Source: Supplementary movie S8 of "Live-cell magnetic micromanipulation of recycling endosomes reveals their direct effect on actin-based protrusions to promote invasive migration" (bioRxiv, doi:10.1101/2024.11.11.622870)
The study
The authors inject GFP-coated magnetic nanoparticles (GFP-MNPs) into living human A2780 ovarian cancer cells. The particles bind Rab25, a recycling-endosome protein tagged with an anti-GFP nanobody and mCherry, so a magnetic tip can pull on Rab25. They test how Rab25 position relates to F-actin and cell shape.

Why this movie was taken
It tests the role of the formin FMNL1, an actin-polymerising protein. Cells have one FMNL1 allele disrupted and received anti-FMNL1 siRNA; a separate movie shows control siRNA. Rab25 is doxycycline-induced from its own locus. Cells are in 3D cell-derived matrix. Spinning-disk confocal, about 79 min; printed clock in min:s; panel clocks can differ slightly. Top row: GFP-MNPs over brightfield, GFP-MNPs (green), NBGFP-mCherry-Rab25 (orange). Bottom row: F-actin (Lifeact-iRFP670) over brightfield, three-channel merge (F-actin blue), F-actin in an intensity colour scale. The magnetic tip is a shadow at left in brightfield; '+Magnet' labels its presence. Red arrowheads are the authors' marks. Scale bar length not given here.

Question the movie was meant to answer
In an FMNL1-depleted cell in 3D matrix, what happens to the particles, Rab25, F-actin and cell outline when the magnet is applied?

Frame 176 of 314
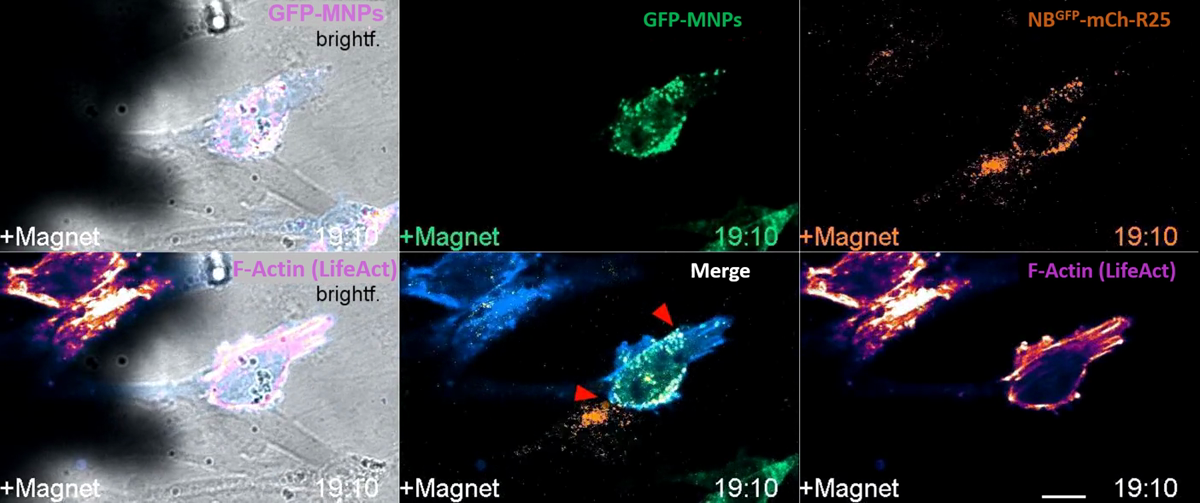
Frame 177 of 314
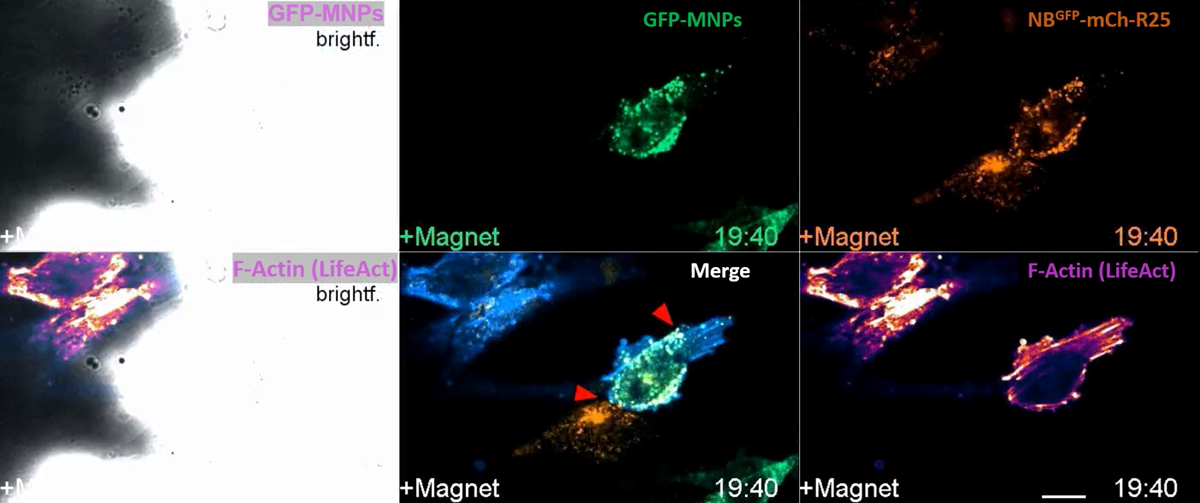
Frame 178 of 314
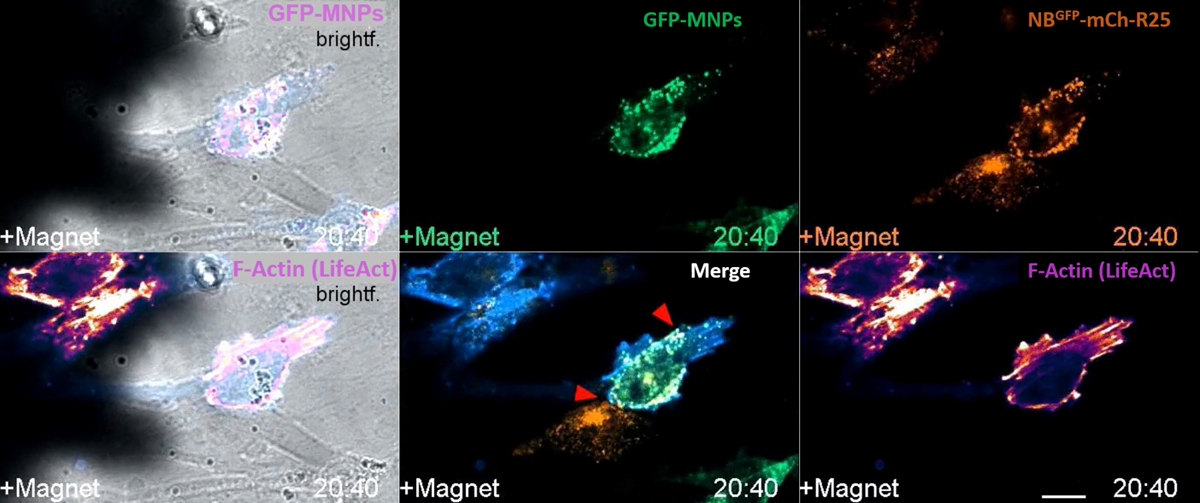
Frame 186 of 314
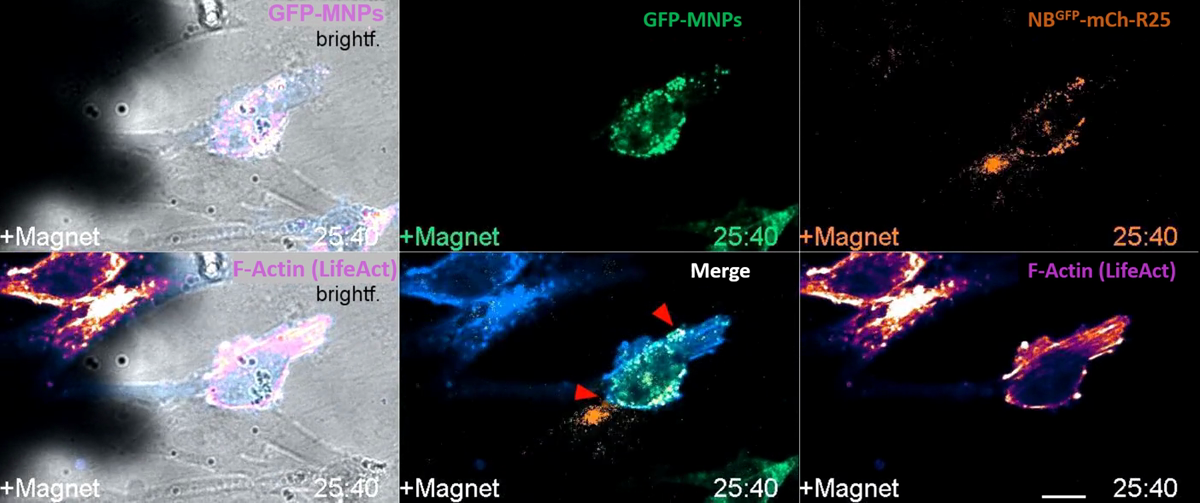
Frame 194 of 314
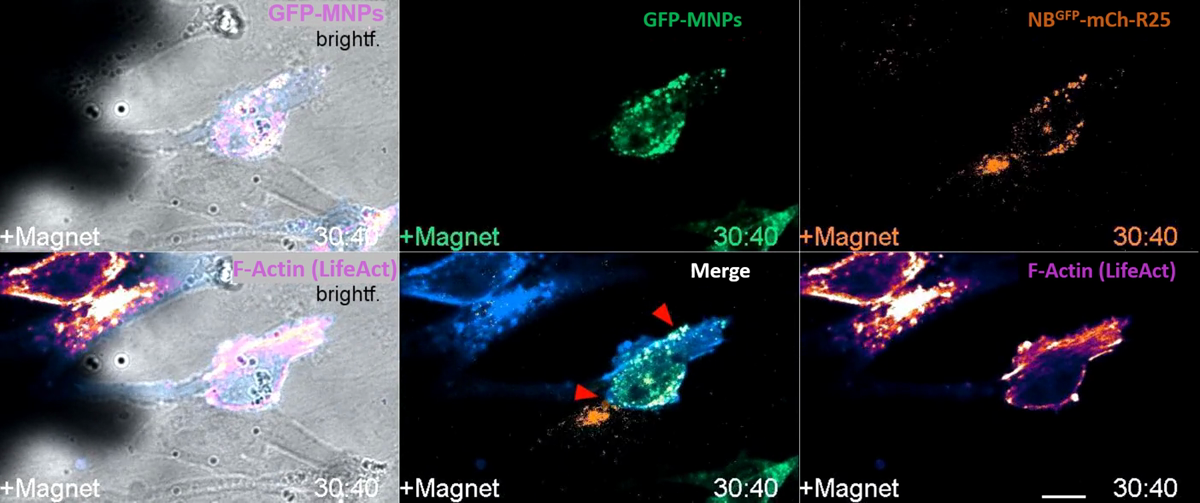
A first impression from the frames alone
A minor GFP-MNP pool gathers on the magnet side without detectable Rab25 and levels off as the tip withdraws. Seen: dim GFP-MNP puncta at the process base become clear only after the tip's closest approach (15:40). They grow until about 58 min and then stop, while matched GFP-MNP/Rab25 puncta stay on the far flank and in the away-facing protrusion. Known: magnetic force falls steeply with distance. Inference: the particles may fall into two mechanical classes, with poorly tethered or Rab25-poor ones creeping and Rab25-bound ones staying anchored. FMNL1 loss might leave Rab25 endosomes harder to move, so the missing protrusion could reflect failed relocation rather than failed actin assembly. Process thickening, focus change or normal traffic could also raise the signal, and Rab25 detection fades.

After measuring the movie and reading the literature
Faint particle build-up toward magnet, already marked
In one cell, a small faint group of magnetic particles gathers at the base of the process facing the magnet, mostly after the tip's closest approach, but the movie cannot show whether these particles lack Rab25, and the authors already point a red arrowhead at the site.

First, what cannot be settled. Whether these particles lack Rab25, and whether the magnet moved them, needs raw bleach-corrected stacks and a magnet-free or reversed-tip control. None is available; this is one cell in a compressed display movie.

The build-up itself is real. GFP-MNP signal in the base of the magnet-facing process rises from 0.09 to 4.65 display units, and relative to Lifeact from 0.027 at 3-20 min to 0.205 at the end, while the away-facing protrusion and an injected neighbour do not rise. It remains small beside the body.

The first reader's timing is mostly right at the start. A wisp precedes the magnet and puncta are visible by 04:10, but the main growth, free of abrupt steps, falls between about 8 and 34 min and is strongest after the closest approach. Two sudden jumps shared with F-actin are probably focus changes and inflate the total. The levelling off is undecided: growth slows, yet the last values are the highest with the tip farthest away, and the late slope is not significant once autocorrelation is counted.

The missing Rab25 is the weak point. Late in the movie 0 of 154 base detections show mCherry, but only 7 of 235 and 4 of 102 equally dim detections elsewhere do, and 90% of red pixels read zero. Nominal p values of 0.045 and 0.024 lean toward a Rab25-poor pool, but they count the same few puncta repeatedly. Before the fading, no usable puncta lay inside the process, so the direct test has n=0; at frames 177-180, 0 of 5 were positive, and these were dimmer than the comparison puncta.

The anchored part is partly contradicted. GFP shifts from the lower edge to the upper flank (ratio 0.48 to 0.77) and Figure 5D of the paper, which shows this cell, arrows both GFP-MNP and Rab25 there. Yet the measured Rab25 shift is weaker (0.48 to 0.55), which counts against a simple common movement, unless fading explains it. An effect of FMNL1 on endosome mobility is untested.

The best reading is slow magnetic enrichment of a few particles, with ordinary traffic and a Rab25-poor class as rivals. The paper gives half-times of about 20 s for cytosolic cargo and 350 s for endosomes, and Figure S12 shows an endosomal cluster creeping for 46 min, so slow movement is known there. The authors already point an arrowhead at this site and call it magnetic enrichment without outgrowth. PMC7775457 describes cargo-free particles drawn into a neurite. Little is left as new.

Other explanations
(1) Ordinary traffic or diffusion into the process, not magnet-driven: 17%. For: wisp before the magnet, highest signal when the tip is far. Against: main rise follows the approach; away-facing tip does not rise.
(2) A Rab25-poor, loosely held particle class: 12%. For: 0/154 late against 3-4%; interior puncta 0/5 at frames 177-180 against 25% of 16 brighter puncta elsewhere; flank GFP gains more than flank Rab25. Against: the 5 interior puncta are dimmer (GFP 13 against 27), repeated detections inflate significance, and mCherry fading with clipping can produce all three. Cytosolic cargo half-time is about 20 s, against about 350 s for endosomal GFP-MNP and Rab25 alike, so a freely diffusing pool should arrive faster.
(3) Pure focus or display artefact: 3%. Against: the step-free rise of frames 159-200.
That FMNL1 loss makes Rab25 endosomes harder to move: untested, no matched control measurement; Fig. 5D bottom arrows Rab25 gathered at the flank in this cell.

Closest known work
PMC12227070 (passages opened): published version of the same study; same FMNL1 result, same statement that endosomal proteins move slower than cytosolic ones. It does not, in passages read, describe a Rab25-free pool. PMC7775457 (passages opened): injected magnetic particles are drawn into a neurite by a tip within minutes, and particles without the capture ligand move without the protein; same principle, different cells and cargo. PMC2850365 and PMC8471295: abstracts only, magnetic endosomes as force probes and particle redistribution in single cells. Left as new: only the unproven Rab25-poor status of this pool.

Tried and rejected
Rectangular ROIs at the base: contaminated by the body edge, replaced by a process-axis kymograph. My earlier claim that base puncta carry normal Rab25 at frames 138-159 is withdrawn: all 12 lie at the body edge, and 0 usable puncta lie inside the process at x<=201. My earlier claim that levelling off is refuted is withdrawn after the autocorrelation check. Duplicate frame 204 and frozen frames 272-314 were kept out of the late matched test. PMC7777770 is not in the collection. Cannot be run here: raw bleach-corrected stacks, reversed tip, magnet-free control.

